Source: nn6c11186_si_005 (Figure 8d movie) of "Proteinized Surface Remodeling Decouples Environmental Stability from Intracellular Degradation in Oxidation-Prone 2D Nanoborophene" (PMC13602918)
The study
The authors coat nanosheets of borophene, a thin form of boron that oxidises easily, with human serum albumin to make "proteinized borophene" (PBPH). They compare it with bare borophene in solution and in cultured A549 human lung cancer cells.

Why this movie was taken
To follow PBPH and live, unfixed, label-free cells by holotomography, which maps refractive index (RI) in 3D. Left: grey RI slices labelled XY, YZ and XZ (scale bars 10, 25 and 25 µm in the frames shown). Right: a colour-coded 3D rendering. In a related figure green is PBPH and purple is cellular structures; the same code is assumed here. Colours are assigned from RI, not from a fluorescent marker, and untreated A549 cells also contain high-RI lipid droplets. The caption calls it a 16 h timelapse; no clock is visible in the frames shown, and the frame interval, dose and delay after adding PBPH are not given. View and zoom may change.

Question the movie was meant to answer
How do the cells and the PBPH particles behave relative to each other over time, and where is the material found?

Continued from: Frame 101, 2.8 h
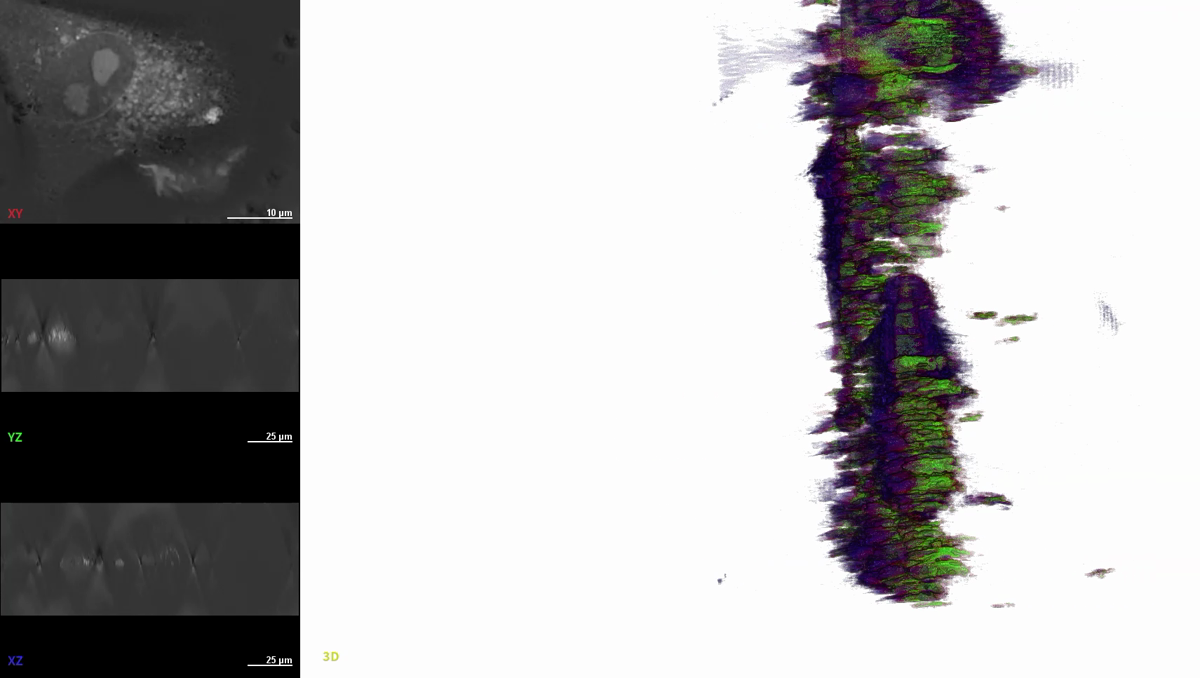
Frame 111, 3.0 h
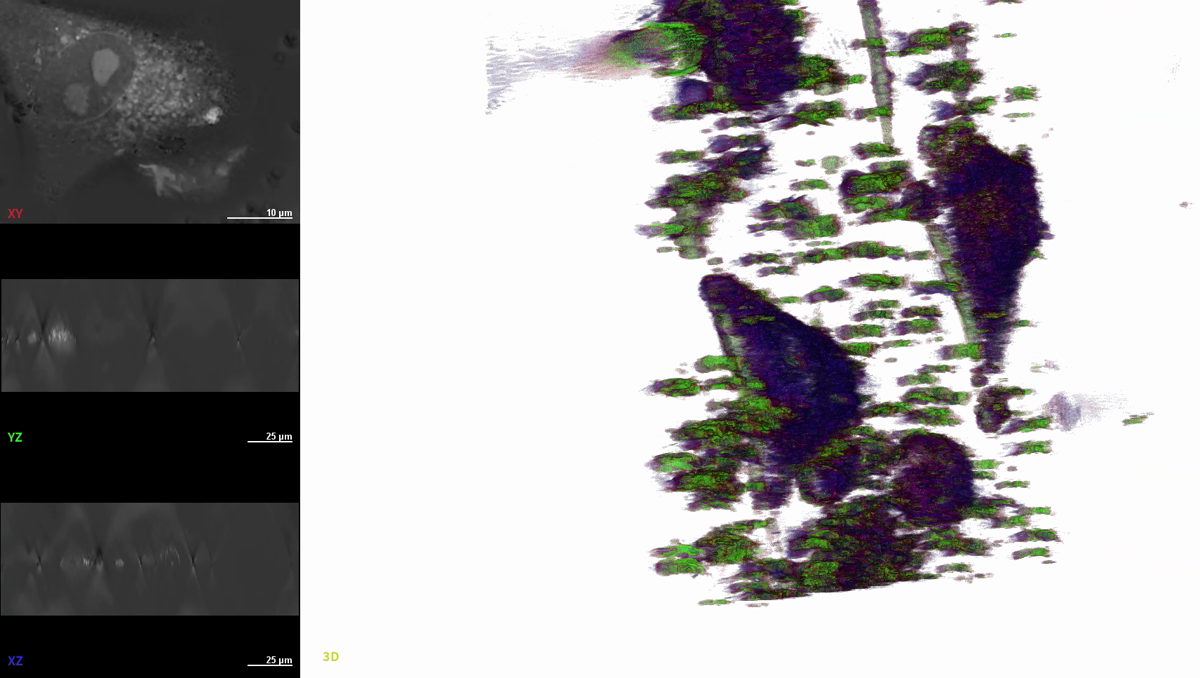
The cells show no activity of their own: the sliced cell's nucleoli, granules and outline are unchanged, and the clumps separate because the same volume turns through edge-on and opens again.

At its thinnest profile, PBPH-coded signal forms a central column with cell-coded fringes on both sides. One smaller rounded body bulges clearly out of one side, and the central cell does so less strongly. Since the clumps do not bulge with them, these bodies probably rise above a settled PBPH layer, although axial blur limits the height estimate.

The large rounded body and its supposed PBPH-coded core now come apart: the patch emerges from one side of the body, at the base of a faint fan that is probably a reconstruction artefact where the volume is cut off. It is therefore most likely a neighbouring clump that crossed the body in projection, and says nothing about the body's contents.

The central cell's panels shrink back to a thin strip, again fitting an RI edge. Most PBPH lies between cells, and uptake remains unresolved.

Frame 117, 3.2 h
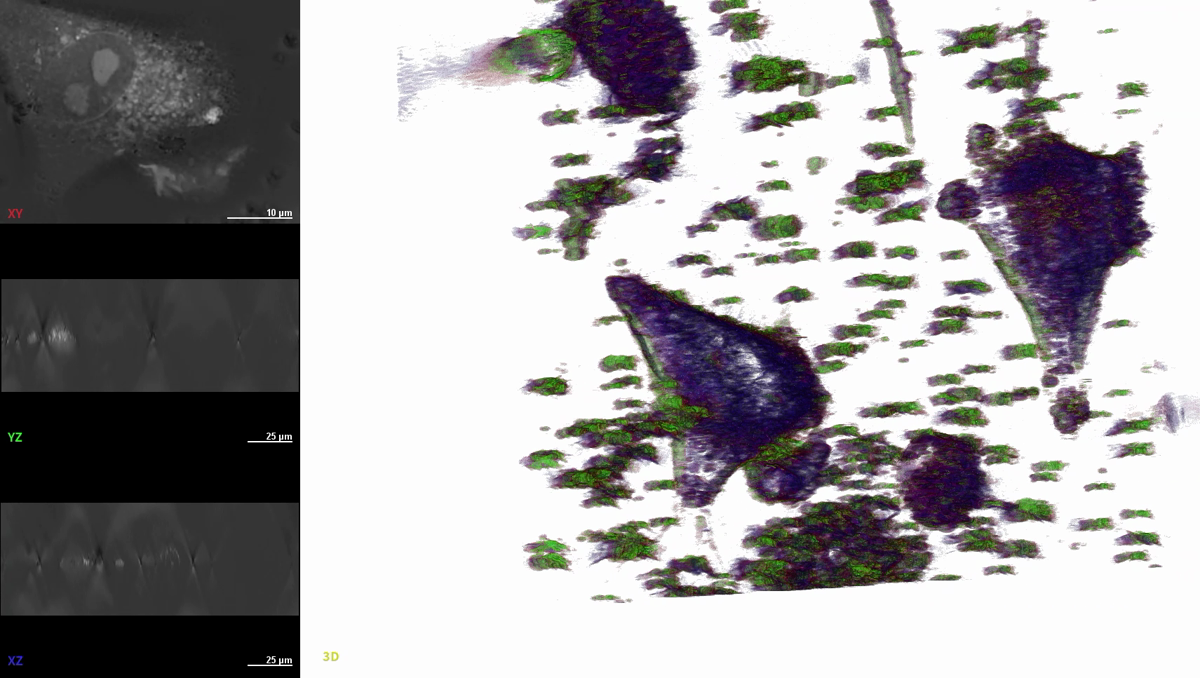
The cells again show no activity of their own: the sliced cell's nucleoli, granules and outline are unchanged, and the spread cells broaden while clumps separate because the same volume keeps opening past edge-on.

The central cell's pale patch grows steadily with this opening. A similar patch appeared from the reverse side, so a low-RI interior, probably the nucleus, now seems more likely than a gap on one face, although the rendering threshold could still create it. The lower lobe looks like a rounded body at this tilt, but the slice shows it as a crescent of bright ridges, so the rounding is probably projection. PBPH-coded signal at its junction with the cell fits a clump caught between two surfaces. Other PBPH-coded signal still crosses the cell's margin, but tilt and depth blur leave uptake unresolved.

Two small rounded bodies now stand out at the second cell's broad end, possibly blebs or attached debris. The PBPH-coded patch clears the large rounded body and resolves into a ring beside it, confirming a separate clump at the edge of the volume.

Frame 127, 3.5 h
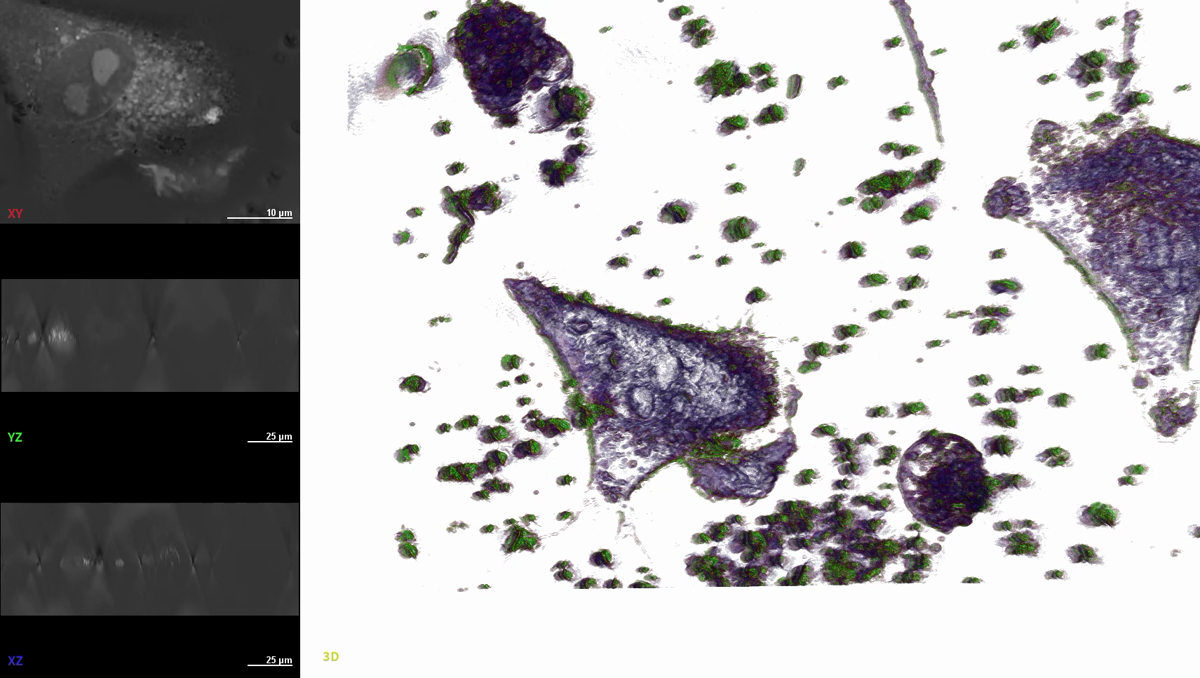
The cells still show no activity of their own: the sliced cell's nucleoli, granules and outline are unchanged, and the spread cells and PBPH clumps separate because the same volume is turning toward face-on.

Two rounded bodies emerge inside the central cell, arranged like the nucleoli in its RI slice, so they are probably those nucleoli. Both spread cells pale across their bodies with the turn, so paleness depends largely on viewing angle, weakening my low-RI reading of the patch. The central cell's lower lobe now looks folded and irregular rather than rounded. It matches the crescent of bright ridges beneath the cell in the slice, which has no nucleus. It is therefore probably a ruffled lamellipodium, a thin actin-filled sheet of this same cell, joined to it by cytoplasm too low in RI to be rendered; a cell fragment is less likely. PBPH-coded signal persists at their junction, fitting trapped or adherent material.

The rounded body beside the PBPH patch reopens into a thin envelope with dense contents on one side, consistent with a dying cell. Fine fibres trail from the central cell's lower point, possibly retraction fibres. Most PBPH remains extracellular; uptake is unresolved.

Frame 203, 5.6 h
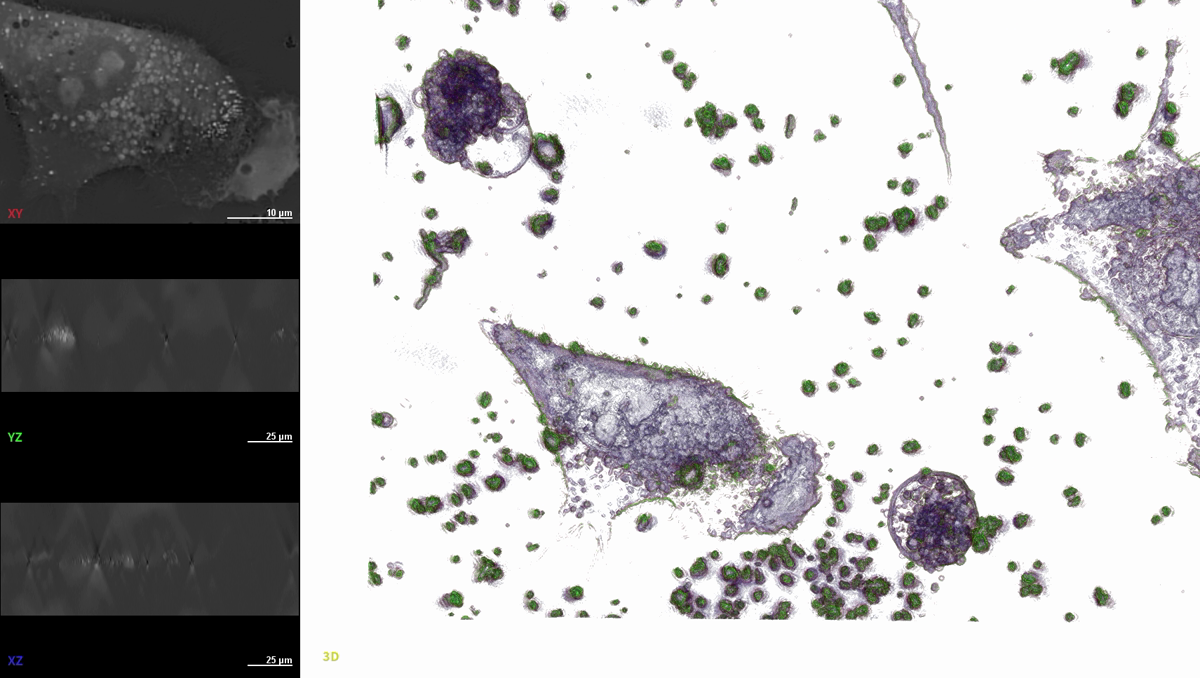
The cells are now visibly alive. Once the volume settles face-on, successive recorded moments follow each other: granules rearrange and cell edges remodel. A companion recording of this same cell carries a clock; matching the cell's shapes puts this live stretch at about 9:58 to 10:16 h of that run, one step every 2 min, so the labels stretch it greatly. Within those 18 min the central cell's folded lobe swings from beneath it to the blunt end and spreads into a smooth sheet. A lower slice shows fine cytoplasm joining sheet and cell, so it is the cell's own lamellipodium, probably driven by Rac and branched actin. A smooth dark vacuole in the sheet could be a macropinosome. The second cell draws its rounded side lobe into a tapered protrusion, probably by the same machinery.

Most PBPH clumps hold their places, the best-fixed to within about 0.3 µm, which fits material stuck to the substrate. The ring-shaped clump moves less than 2 µm as the central cell's lower margin comes to overlap it. It blurs when the focus drops to where a free clump is sharp, so it probably sits higher, near the nucleoli: on top of the cell or inside it. Both rounded bodies change little, consistent with dying or dead cells.

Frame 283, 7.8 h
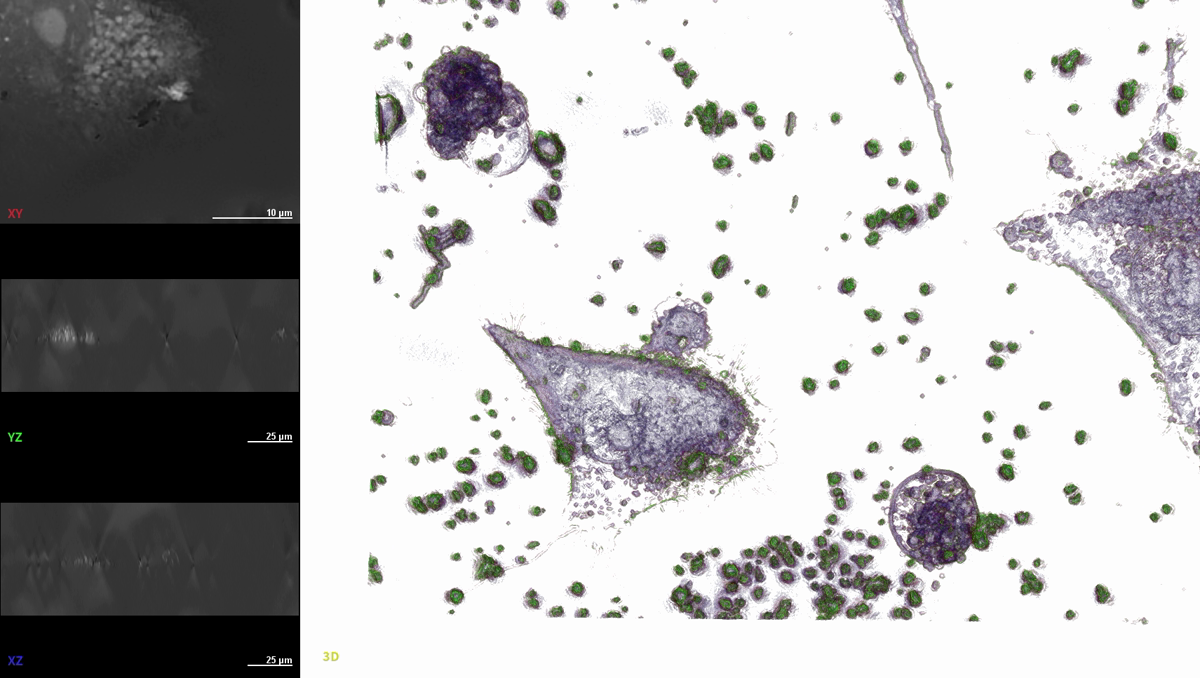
The central cell's lamellipodium travels around its blunt end and onto its upper margin. It stretches into a strip, fans out again, then draws up into a compact, ruffled knob, its centre moving roughly 25 µm in about 16 min by the matched clock. It keeps contact with the cell and shows no nucleus, so a wave of actin assembly running along the cell's own edge fits better than a separate cell or fragment crawling over it. Peripheral ruffles that travel around the cell edge are described in other cells (PMC6705860).

The best-fixed free PBPH clumps stay within about 0.3 µm, but the ring-shaped clump and one on the opposite lower margin each shift 2 to 3 µm with the cell. These two are therefore probably attached to the cell and carried by it rather than fixed to the substrate. The ring clump lies further within the outline, yet entry remains unproven.

The second cell's upper edge thins to scattered granules, leaving a separate small body and a beaded process, consistent with local retraction.

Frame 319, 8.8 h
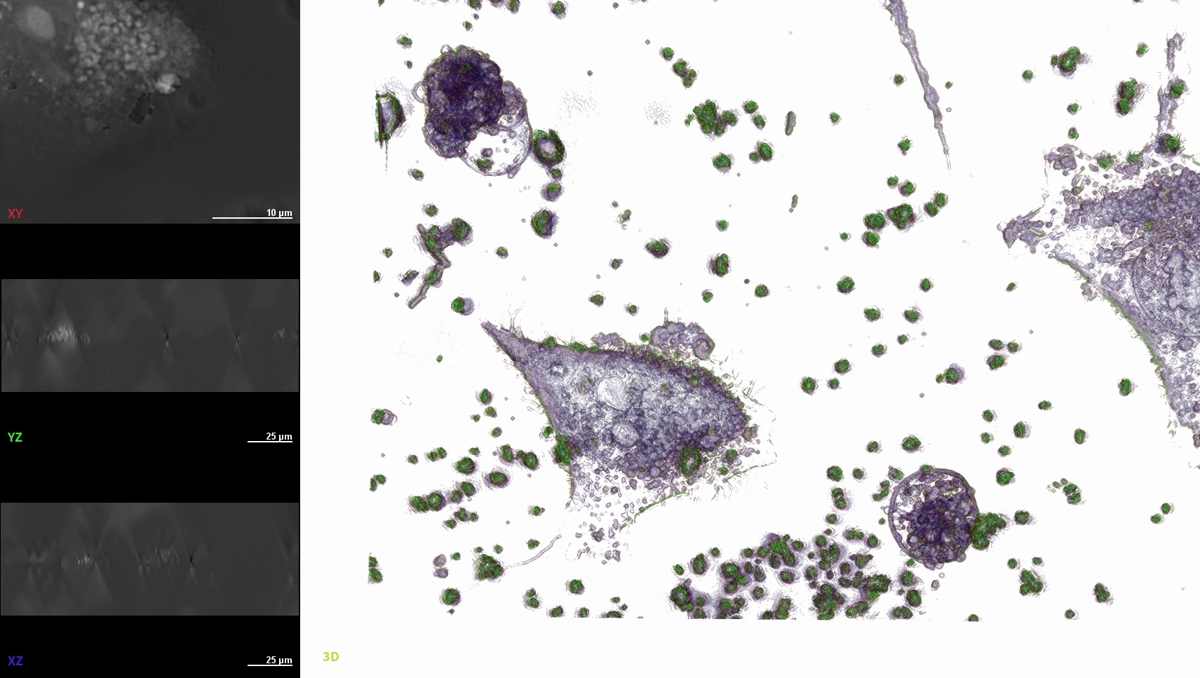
The central cell's ruffle stalls on the upper margin and folds up within about 10 min of matched clock time. It first fans into a broad, scalloped sheet, then opens one or two holes, pinches into two linked lobes and collapses into a row of knobs along the margin, probably as actin support is lost. A second thin strip appears beside it, nearer the pointed end. The holes could be gaps between folds or fluid-filled vacuoles forming in the ruffle.

Below, granules spread outward from the body toward the lower edge line, suggesting transport into a thin lamella whose low-RI cytoplasm is not rendered. The two nucleoli stand out more clearly. The second cell's material extends toward the separate small body, partly reversing its earlier retraction.

Most free PBPH stays fixed. The ring-shaped clump remains at the lower margin, neither released nor carried deeper, which fits persistent attachment but does not establish uptake.

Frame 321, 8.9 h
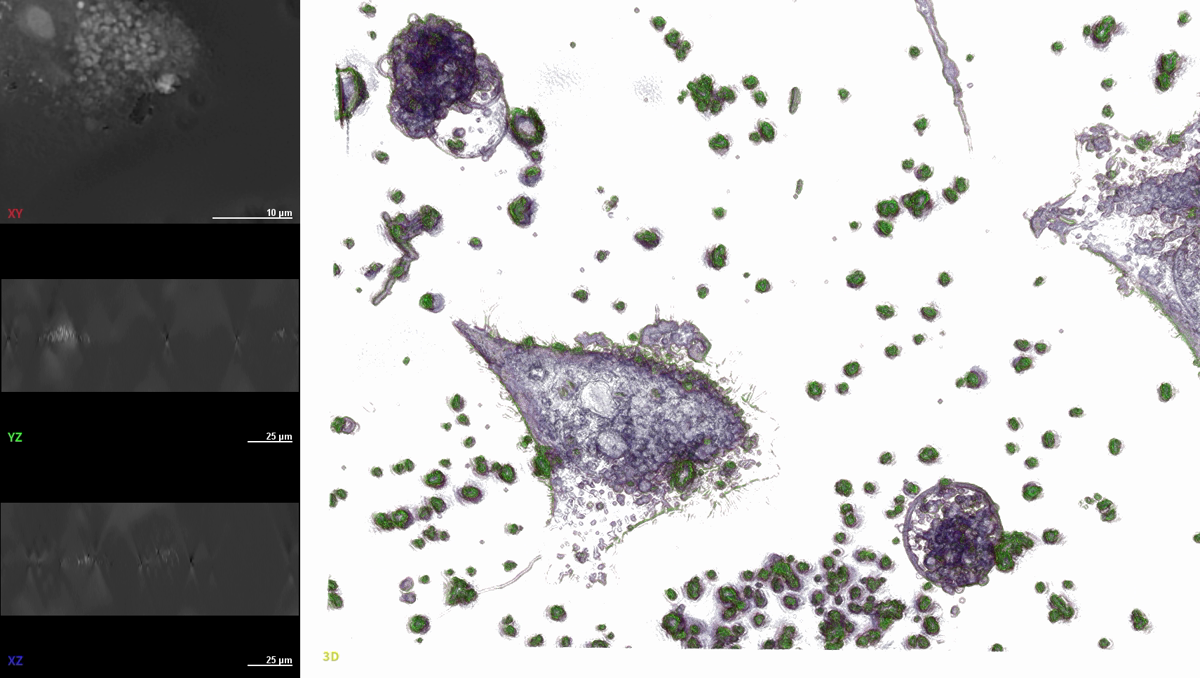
The cells show no detectable activity here. The central cell's folded knobs, two nucleoli and lower granules keep their arrangement, as do the second cell's visible edge and the PBPH clumps. Everything enlarges and spreads apart in proportion, by about 11%, so one recorded moment is being magnified: the cells are not growing, and particles are not dispersing.

The closer view shows short, fine fibres along the central cell's margins and near its pointed end, probably filopodia or retraction fibres. Small PBPH-coded spots dot its upper margin separately rather than forming a smooth strip, so some may be adherent particles as well as RI edge.

A few PBPH-coded flecks also lie beside the nucleoli. They could be particles above or below the nucleus, or low-RI vacuoles given the same code, since PBPH clumps themselves mostly read darker than the medium in the slices; nuclear entry cannot be inferred. Similar spots within the dying cell's clear bleb carry the same ambiguity. The ring-shaped clump remains at the lower margin, and uptake is still unresolved.

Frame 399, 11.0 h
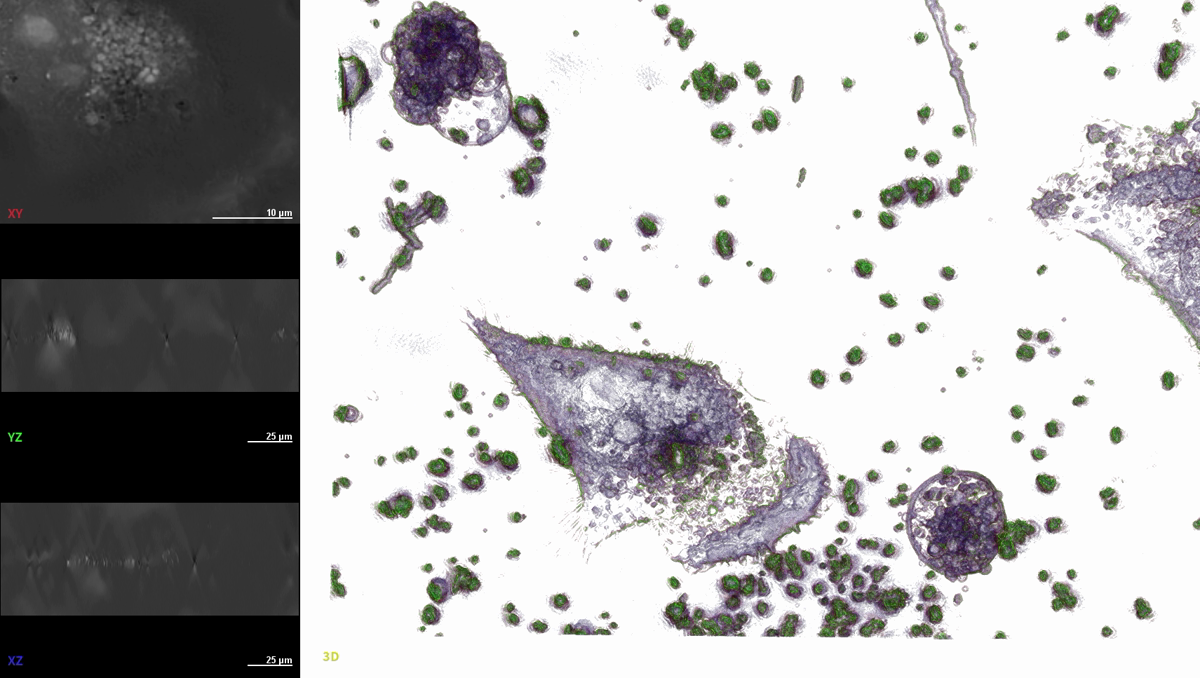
The central cell shifts its protrusive activity from its upper margin to its lower blunt end. The folded knobs shrink and vanish; before the last has gone, a new ruffled sheet appears below and lengthens into a crescent ahead of the body, with granules filling the space behind it. This fits an actin-driven lamellipodium fronting a thin, low-RI lamella. Nothing is seen travelling between the two sites, so this front was newly assembled. The lower-left granules and long fibre withdraw as the blunt end protrudes, suggesting repolarization.

The ring-shaped PBPH clump and the nearer nucleolus draw together, from about 12 to 8.5 µm apart, amid dense cell-coded material. Measured against fixed clumps, each moves roughly 2 µm toward the other, so nuclear movement accounts for about half of the approach. The clump's own share is cell-driven: retrograde flow could carry it on the upper membrane, or it could be in an endocytic compartment. This is not proof of uptake. The crescent also reaches the crowded PBPH patch, without visible gathering. Most free clumps stay fixed, and the rounded bodies do not migrate.

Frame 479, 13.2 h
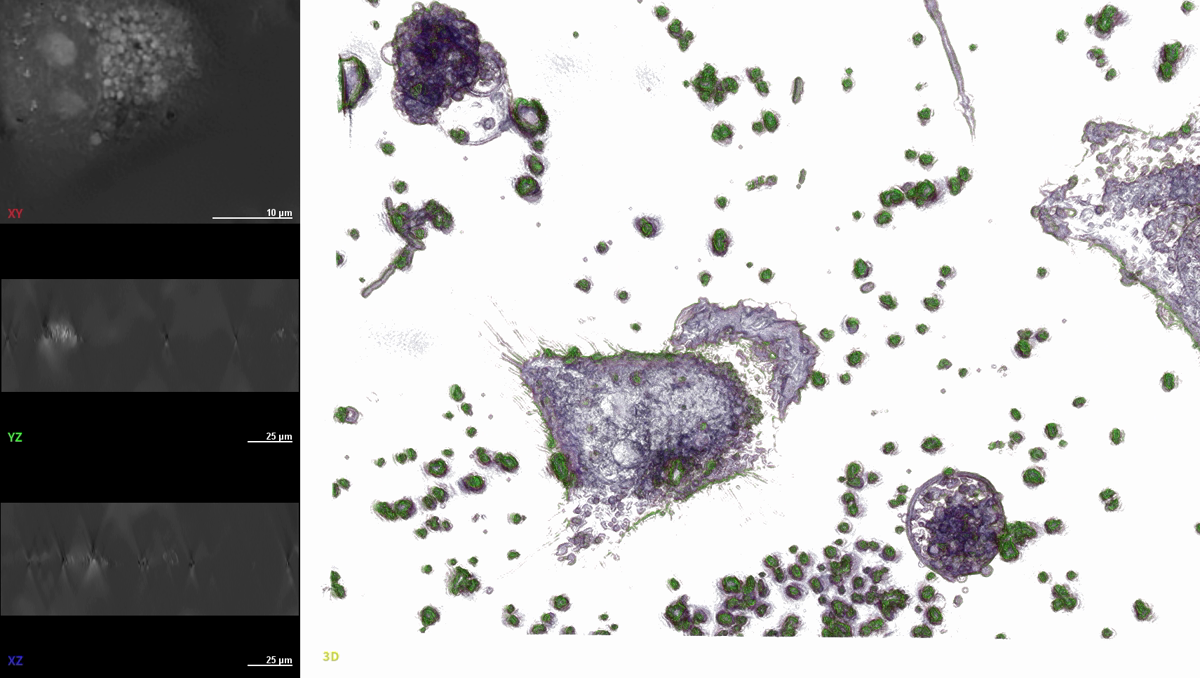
The central cell moves its leading edge again and pulls in its rear. The lower crescent shrinks to a small flap and disappears, while a new ruffled sheet starts at the upper blunt corner before the old one is gone, then widens into a crescent. Their coexistence favours separate, probably Rac- and actin-driven, lamellipodia over one travelling body. The lower front was therefore brief, not the lasting repolarization I suggested.

The pointed end shortens toward the body, leaving fine fibres along its former track. These are probably retraction fibres, left as myosin contraction and adhesion release draw in a tail; the blunt side now looks like the front. Granules spread again at the lower left.

The ring-shaped PBPH clump keeps its place beside the nucleolus as both shift slightly, so its inward movement has paused and it now travels with the cell. Stable surface attachment or a perinuclear compartment would both fit. The crowded patch remains after the crescent withdraws, with no clear collection of clumps.

